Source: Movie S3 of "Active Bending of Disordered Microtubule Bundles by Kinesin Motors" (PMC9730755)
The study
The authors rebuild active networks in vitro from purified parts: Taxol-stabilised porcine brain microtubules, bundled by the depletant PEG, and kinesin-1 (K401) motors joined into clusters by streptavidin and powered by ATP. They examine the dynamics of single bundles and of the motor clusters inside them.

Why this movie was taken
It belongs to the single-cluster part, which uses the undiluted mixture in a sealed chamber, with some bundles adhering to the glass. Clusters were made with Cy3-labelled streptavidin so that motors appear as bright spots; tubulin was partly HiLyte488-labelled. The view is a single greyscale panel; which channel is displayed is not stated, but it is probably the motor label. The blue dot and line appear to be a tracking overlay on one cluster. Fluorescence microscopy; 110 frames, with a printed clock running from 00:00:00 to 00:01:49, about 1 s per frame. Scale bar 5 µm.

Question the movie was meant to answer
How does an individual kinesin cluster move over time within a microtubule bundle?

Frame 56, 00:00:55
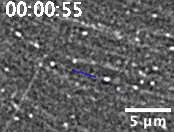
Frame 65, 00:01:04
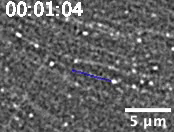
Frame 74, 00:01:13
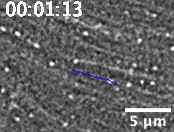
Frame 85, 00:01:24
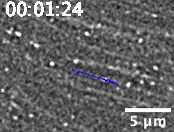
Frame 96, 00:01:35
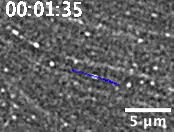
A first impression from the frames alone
One of a pair of clusters fades into a smear as its partner jumps away and then locks. Seen: for about 50 s the two clusters approach, separate and slide past each other. At about 52 s both are compact spots. By 55-56 s the left one is a diffuse patch, elongated across the row, and by 59 s it is no longer recognisable. Between about 52 and 55 s the brighter one shifts roughly 0.5-0.6 µm away from it along the bundle axis. It then stays within a few tenths of a µm for the remaining 50 s or so. The earlier notes stop following this pair before this. Inference: the two clusters may have been mechanically coupled through shared or antiparallel filaments. Detachment of one, or of the filament carrying it, would release tension and let the survivor relax to a stable site. Alternatives are a coincidental defocus of the partner and an unrelated step by the brighter cluster.

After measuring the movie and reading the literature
Motor spot reverses; its partner is probably not lost
One bright motor cluster turned round, ran about 0.8 micrometre at ordinary motor speed and nearly stopped, while the neighbour that seemed to vanish had most likely crossed a third faint cluster, so the run need not be a recoil from losing a partner.

In this assay the bright dots are probably kinesin-1 clusters on depletion-made microtubule bundles of mixed polarity. The first reader saw one of a pair dissolve into a smear while the other jumped away and locked, and suggested release of stored tension.

Two tests the judgement needs could not be made or did not decide. The tubulin channel is not shown, so walking cannot be told from riding a sliding filament. The shape of the run does not separate a steady ramp from a 3 s relaxation.

The jump is seen. The bright cluster creeps about 0.3 µm towards its partner, turns within one frame at frame 52, covers about 0.83 µm by frame 57 and nearly stops, with 0.4 µm more creep by the end. Frame drift is at most 0.25 px and no frames repeat.

The partner's loss is not confirmed. A third faint cluster is present, and the smear of frames 56-58 is where it and the left-moving partner overlap. The area holds 1.82 spots per frame before frame 59 and 1.85 after, against at most 0.05 in blank boxes. Summed signal does not fall with the smear, but does fall after the mobile spot leaves. Which outgoing spot is the partner is inferred. The jump also comes first: two steps are made while the partner is undiminished in frames 53-54; it dips in frame 55.

Similar runs are common: 265 in three movies, 106 with no tracked neighbour within 1.5 µm. Of the remaining 159, 137 kept their nearest neighbour for 6 s; 22 did not, against 15.8 expected. One result goes the other way: in this movie alone, 3 of 12 lost the neighbour, P = 0.023. The count is small, uncorrected, and one of the three is the third spot's own run into the overlap; the other two movies show no excess. Opposed motion of neighbours shows no consistent excess either.

The source paper reports reversal in 80 of 1128 clusters, with run lengths, stalls and velocities, and explains it as switching to a filament of opposite polarity. Its other figures show bundles or schematics. It does not treat this pair. For this one event, reversal beside an unrelated crossing is the best reading, at about 80%. Coordinated antiparallel sliding remains possible but unsupported; recoil is unlikely. Unfiltered two-colour data would settle it.

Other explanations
1. Recoil after the partner or its filament detached (first reader): about 4%. For: away from the partner, within seconds; 3/12 neighbour losses in this movie (P = 0.023); exponential shape not excluded. Against: jump comes first, spot count and signal conserved, no excess in the other two movies.

2. Coincidental defocus or detachment of the partner plus an unrelated step: about 6%. For: dip to 92 in frame 55. Against: conserved spot count and signal; the near neighbour at (138, 32) stays compact.

3. Both clusters carried on antiparallel filaments sliding past each other: about 9%. For: the pair approach to about 0.9 µm and then part in opposite directions, and a faint neighbour near (140, 33) shifts 2-3 px left at frames 53-54 as the bright one goes right. Against: the partner turns later; pooled displacement of neighbours along the run is -0.052 ± 0.042, +0.007 ± 0.023 and +0.121 ± 0.032 µm against nulls of -0.025, -0.006 and +0.061, with opposed motion over 0.2 µm in 16%, 11% and 6% against 9%, 13% and 8%. If anything movie si_003 leans to co-movement.

4. Drift, splice or display artefact for the jump: below 1%.

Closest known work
PMC9730755 (opened; the source, and the nearest): same assay, reports reversal, run, stall and detachment of clusters as populations. Differs only in not following this pair. Nothing is left as new once the partner's loss is not confirmed.

PMC11268426 (opened, passages only): kinesin-14 bundles with depletant; filaments slide both ways or extend. About filaments, not motor spots; no neighbour-loss result in the passages read.

PMC10662051 (search abstract only): vesicles with opposing motors show runs, pauses and reversals. Other motors and geometry.

The source's reference 37 (kinesin-1 reversing on PEG-made bundles, 34%) is known only from the source's text; not found in the searches.

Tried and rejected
- Drift and repeated frames: none.
- The automatic partner track in a check jumped onto the bright cluster at frame 35 and was discarded; peak list and global linking used instead.
- First event count replaced by a stricter directed-run count.
- Run shape as a test of recoil: inconclusive, ramp 0.028 against exponential 0.032 µm rms. My earlier use of steady speed as evidence against recoil is withdrawn.
- Neighbour-loss test with matched null: 3/12, 7/59, 12/88; significant only in this movie, P = 0.023, uncorrected.
- Neighbour co-movement: no consistent effect.
- Searches for recoil, coupled clusters and bundle reversals: no direct match.

